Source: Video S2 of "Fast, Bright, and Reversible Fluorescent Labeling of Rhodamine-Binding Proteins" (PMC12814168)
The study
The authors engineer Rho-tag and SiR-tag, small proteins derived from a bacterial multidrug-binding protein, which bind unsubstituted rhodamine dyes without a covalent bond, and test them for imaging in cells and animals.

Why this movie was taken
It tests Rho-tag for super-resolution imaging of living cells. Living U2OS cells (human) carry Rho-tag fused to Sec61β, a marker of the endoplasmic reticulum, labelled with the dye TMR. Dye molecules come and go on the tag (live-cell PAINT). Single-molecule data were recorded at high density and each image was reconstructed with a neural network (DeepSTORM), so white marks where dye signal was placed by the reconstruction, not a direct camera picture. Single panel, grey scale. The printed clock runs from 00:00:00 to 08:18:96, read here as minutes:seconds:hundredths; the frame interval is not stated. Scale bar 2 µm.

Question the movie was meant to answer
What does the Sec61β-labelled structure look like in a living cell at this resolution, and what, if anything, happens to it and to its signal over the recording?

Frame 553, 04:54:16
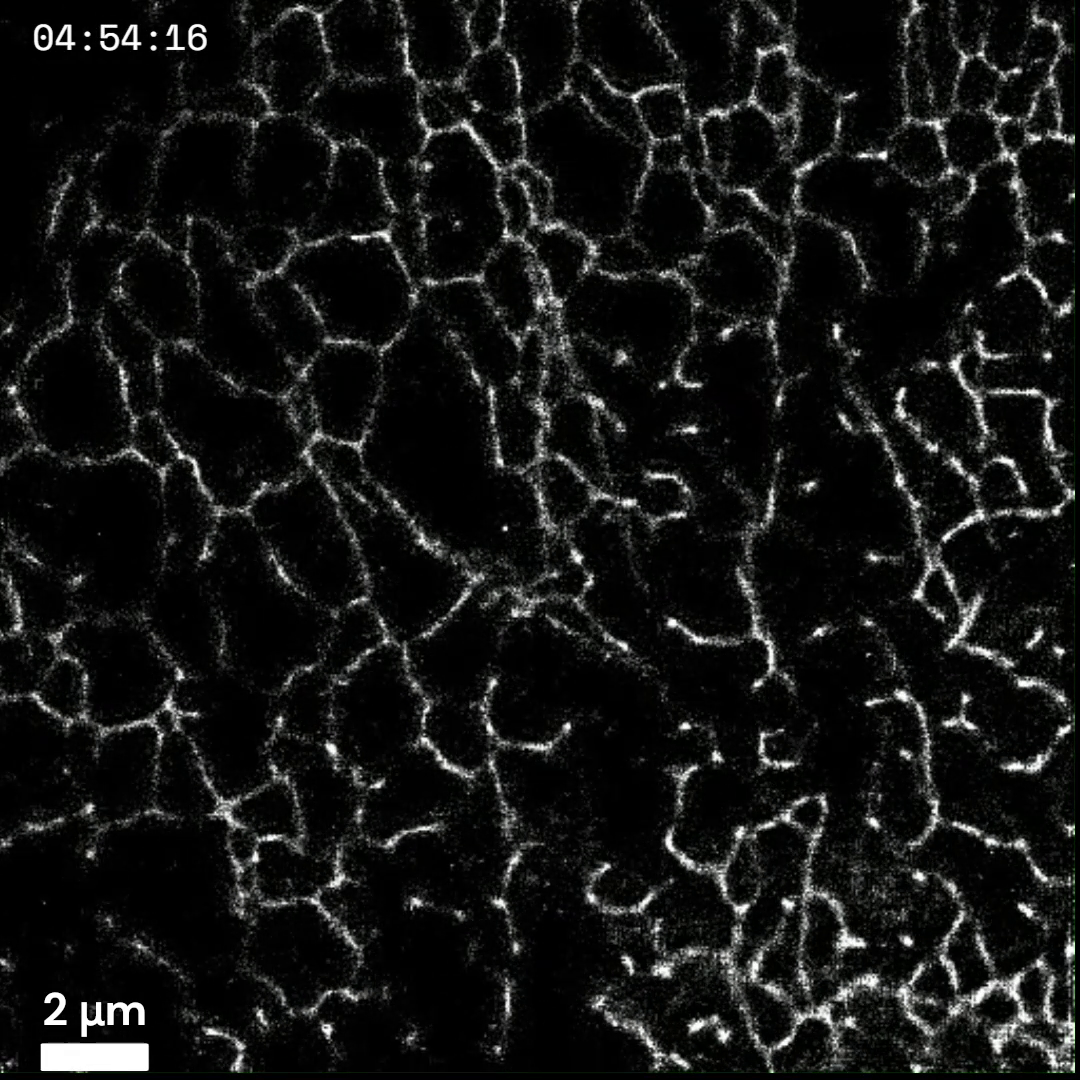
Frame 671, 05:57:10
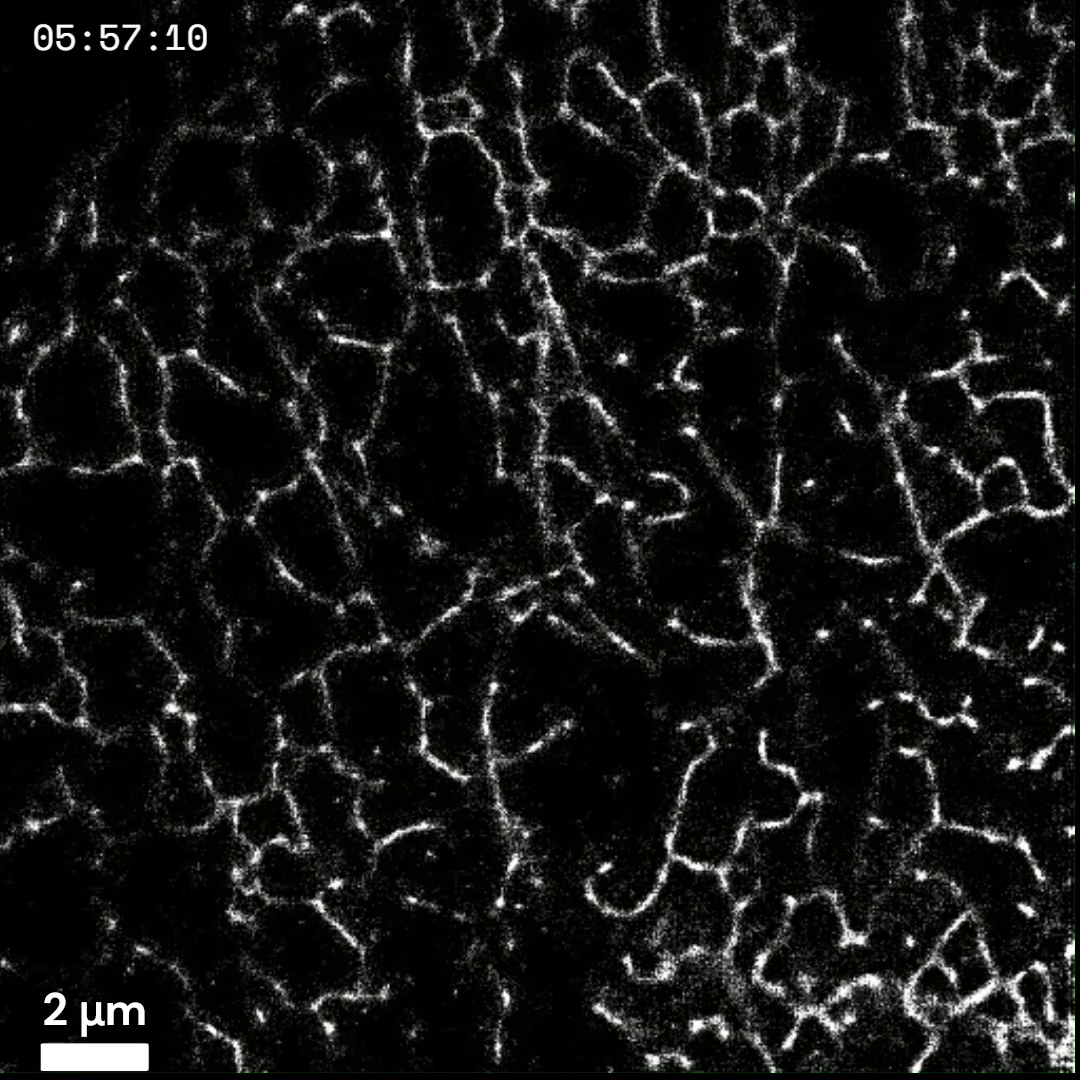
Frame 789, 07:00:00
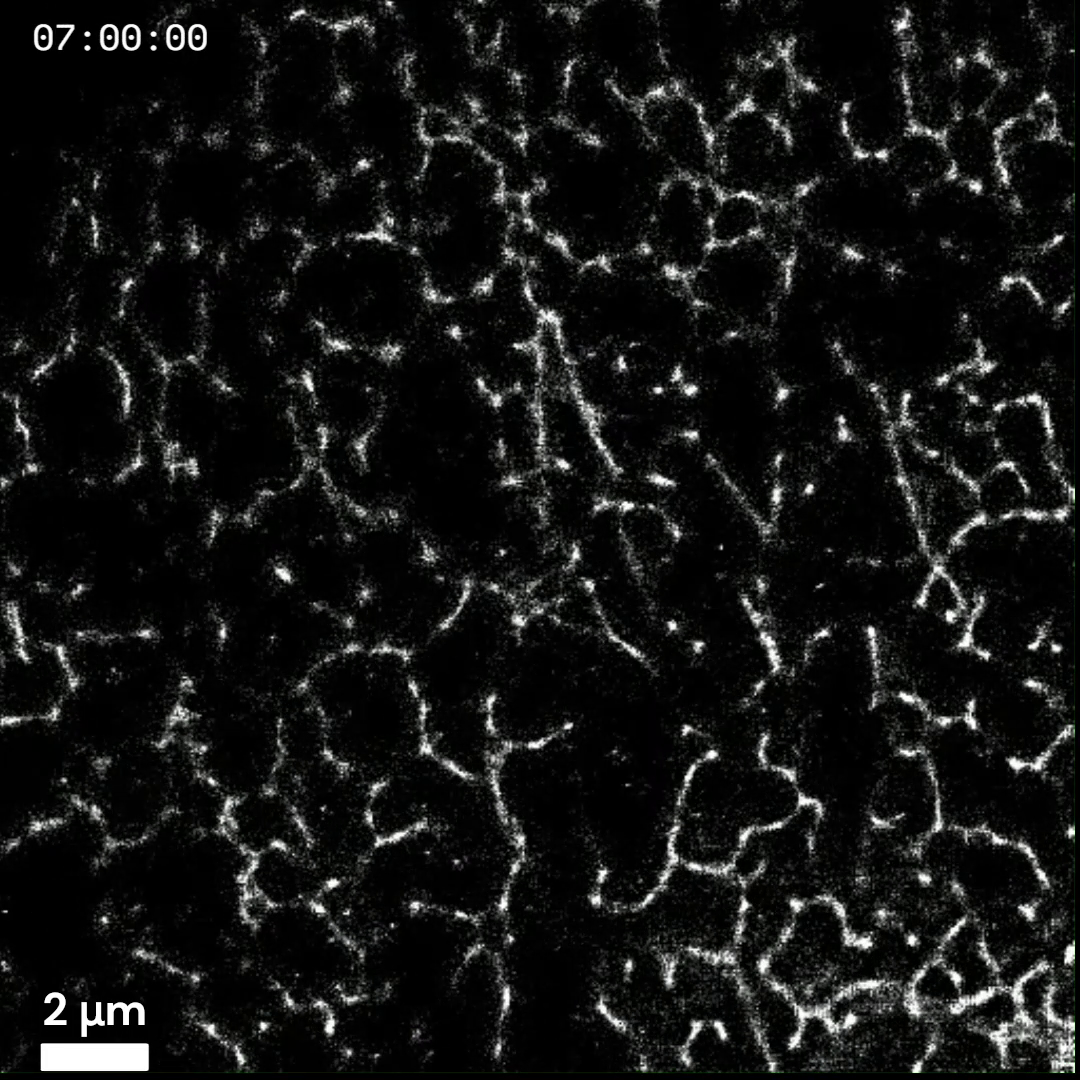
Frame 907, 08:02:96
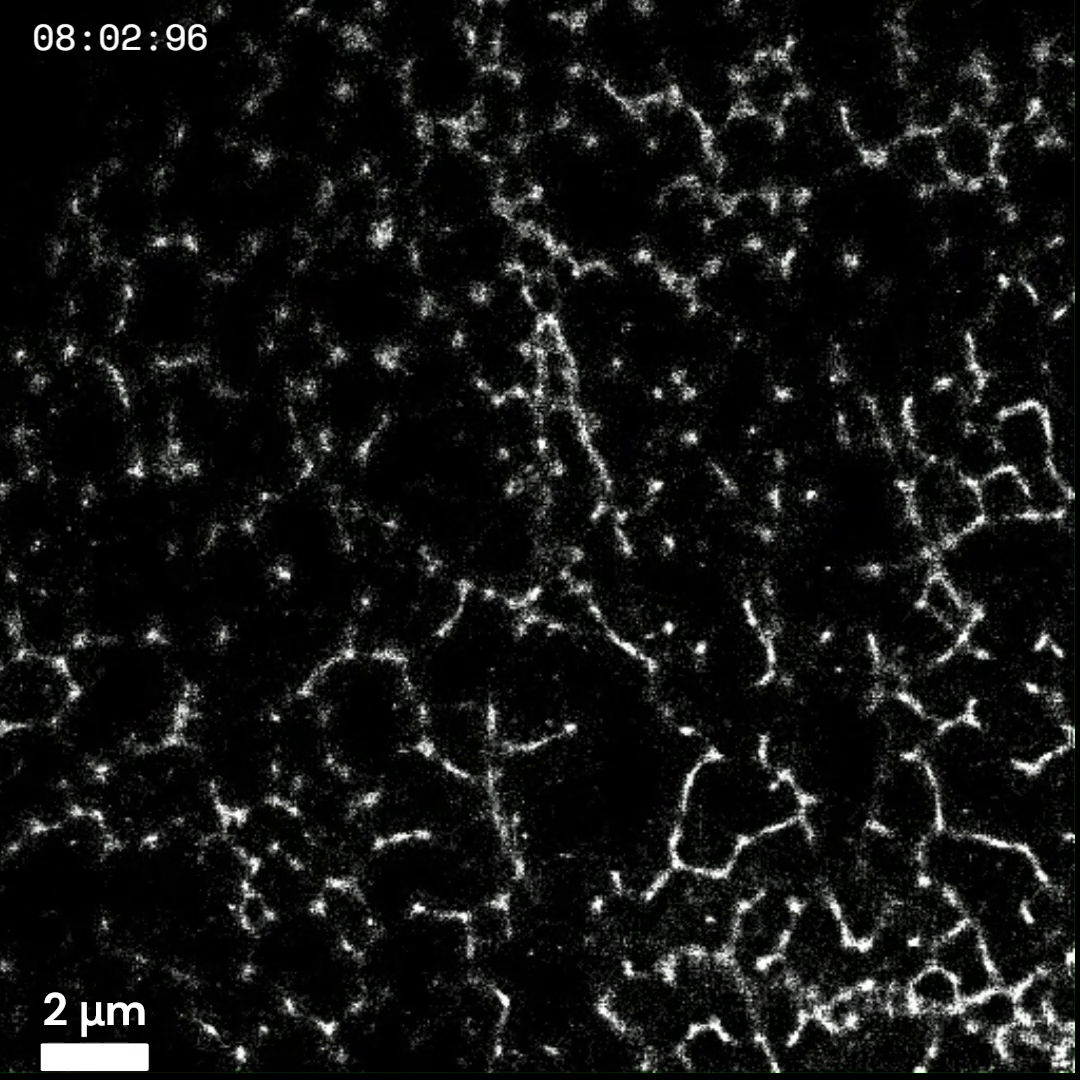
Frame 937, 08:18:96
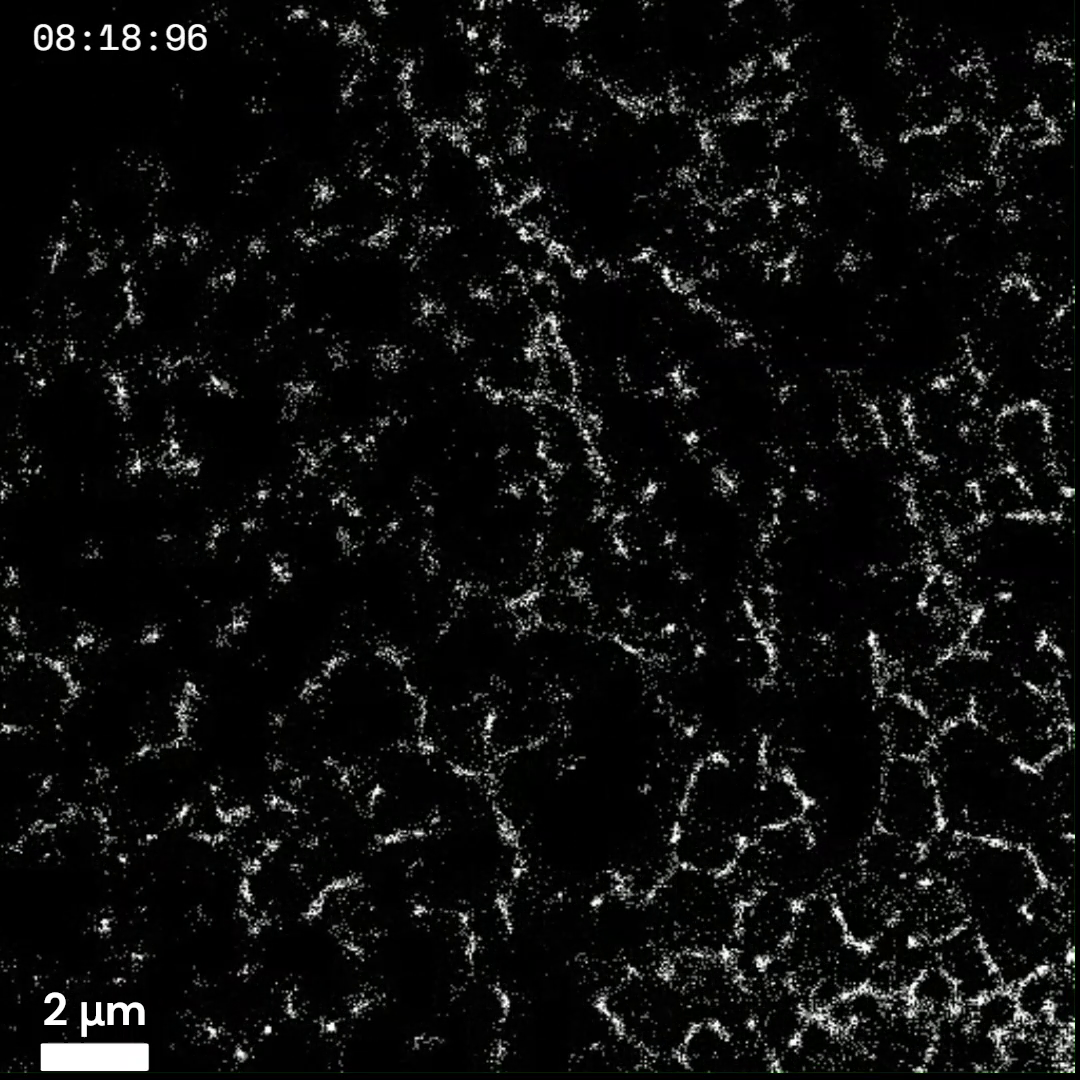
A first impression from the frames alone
Late fixed points may be surviving three-way junctions rather than random membrane pieces. Seen: the late points hold position as walls vanish, and several look slightly angular or star-like, as if short arms remain. In the thicker side, an isolated Y-shaped fragment shows the same order directly: from about 255 s its three short arms persist without clear long links, and it holds position and shape for minutes. Known: proteins such as lunapark concentrate at and stabilise three-way junctions. Inference: junctions may outlast the tubules between them, so the points could map the old vertices. Alternatives are organelle contact sites, regular beading of tubules, sloping tubules or dye clusters.

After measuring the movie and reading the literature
Late ER points are not mainly surviving junctions
Late in this one-cell recording the visible endoplasmic reticulum web breaks into scattered bright points, but most of them do not sit on former three-way junctions: by blind scoring 3 of 30 did, against 10 of 30 equally bright comparison spots.

The first reader proposed that the late fixed points are old three-way junctions that outlast the tubules between them. What could not be tested comes first: there is one cell, no junction marker, no low-light control and no depth information, so nothing here proves a mechanism.

The points exist. In frames 893-907 there are 87 compact isolated points, about 0.4 um long, formed gradually as walls faded. They move about 0.1 um in 54 s, but equally bright spots on the intact web move hardly more. Position-holding is therefore not a special property.

The junction reading fails its own test. With a strict skeleton, 0 of 57, 1 of 51 and 1 of 51 points lay near a junction at frames 671, 711 and 751, below chance expectation. That skeleton missed many dim walls, so I repeated the test more sensitively: 5 of 68, 6 of 70 and 4 of 71, against 12.5, 14.2 and 9.9 expected. True junctions followed by the same code were found again far above chance, 46 of 93 against 24.3. Tracking points backwards did not change this. Scored blind at frame 671, 3 of 30 points sat on a junction, against 10 of 30 brightness-matched spots (p=0.057, one scorer). Histories show smooth mid-wall segments shrinking to points, and a few vertices doing the same.

The Y fragment, a single event, stays joined upwards beyond the time stated and ends as three dots, two at side-arm ends. Spacing is no more regular than chance.

Evidence on the other side: junctions still intact at frames 731 and 751 (n=15, 21), and weakly at 691, kept more signal than equally bright wall; four earlier frames showed no difference. Junction memory in moving walls fades within about 110 s. A small junction effect is possible.

The likeliest account, inferred, is breakup or retraction of thin peripheral ER under strong 561 nm light (8.83 kW/cm2), sharpened by falling localisation counts. Earlier work by the method used 0.32 kW/cm2 at 647 nm and describes no signal loss, with a different tag and dye.

The paper shows the movie but describes only ER movement. Figure S15 shows 0-80 s and plots localisations to 300 s; Figure 3E is a still. Nearest known: ER breakup after atlastin inhibition in U2OS cells (PMC5021524). What is left as new is a negative result in one cell.

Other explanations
1. Surviving junctions as the main source (first reader). For: individual cases (a check rows 2, 8, 20; blind 3/30); late excess at 731/751 and weakly 691. Junctions are brighter than wall from the start (about 137 v 105-110), so plain dimming predicts some of this. Against: all position tests; the Y ends as mainly arm-end dots. About 0.05.
2. Signal/reconstruction effect: falling localisations, moving window and display scaling leave the brightest places. For: p99 brightness stays near 200 while upper-left mean falls from about 20 to 13; localisations fall to about 0.7 by 300 s. Against: points have little advance brightness (77th-82nd percentile of nearby wall v 71st-77th for random positions moved to their local peak), and some segments visibly shorten. About 0.25 as main cause; very likely contributes.
3. Regular beading: spacing gives no support; irregular beading remains possible. About 0.05.
4. Contact sites, or tubules leaving the illuminated sheet. For: a few dots predate breakup, e.g. about (690,440) from frame 401. Against: as a group no more stationary than matched maxima. Untested by marker; about 0.1 as main cause.
5. Tubule ends: enriched only late (frame 751 0.80 v 0.52; 691 p=0.017), as expected once fragments are short; not an independent cause.

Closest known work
Nearest opened: PMC5021524 (passages). Atlastin inhibition breaks the U2OS ER into small vesicles; it proposes that free tubule ends retract or shed vesicles, and that lunapark only affects abundance of junctions and tubules. Same: tubule web to small pieces. Differs: genetic cause, vesicles move rapidly. Left as new: only that in one strongly lit cell the late pieces do not map old junctions.
PMC2668765 (passages): reversible ER fission to vesicles, possibly beads on a string, after NMDA or ionomycin, in neurons.
PMC10480660 (passages): same method family, live ER in U2OS, 12.5 min, far lower light, described as without signal loss; no fragmentation in the passages read.
PMC6588657 (passages): lunapark stabilises junctions; no test of junctions outlasting tubules in the passages read.
PMC11935122 (passages): low-dose ER imaging motivated by phototoxicity.
PMC11853634 (not opened, search extract only): pearl-necklace mitochondria from phototoxicity.
Searches found no paper on ER points mapping former junctions.

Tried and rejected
Fixed-threshold skeleton: no enrichment, but dim walls missed and null not local. Very sensitive ridge skeleton: over 800 mostly false junctions, uninformative; early references below chance, 671-751 at chance. Strict skeleton passed controls but covered only about half the points, so medium and looser versions were added; both passed controls and show no enrichment. Isolation filter: repeated with all late maxima, still null. Wall movement: repeated with backward tracking, still null. Arm counting is lenient (41% of control maxima pass), so blind scoring was added. Regular spacing and unusual immobility were tested and not supported.

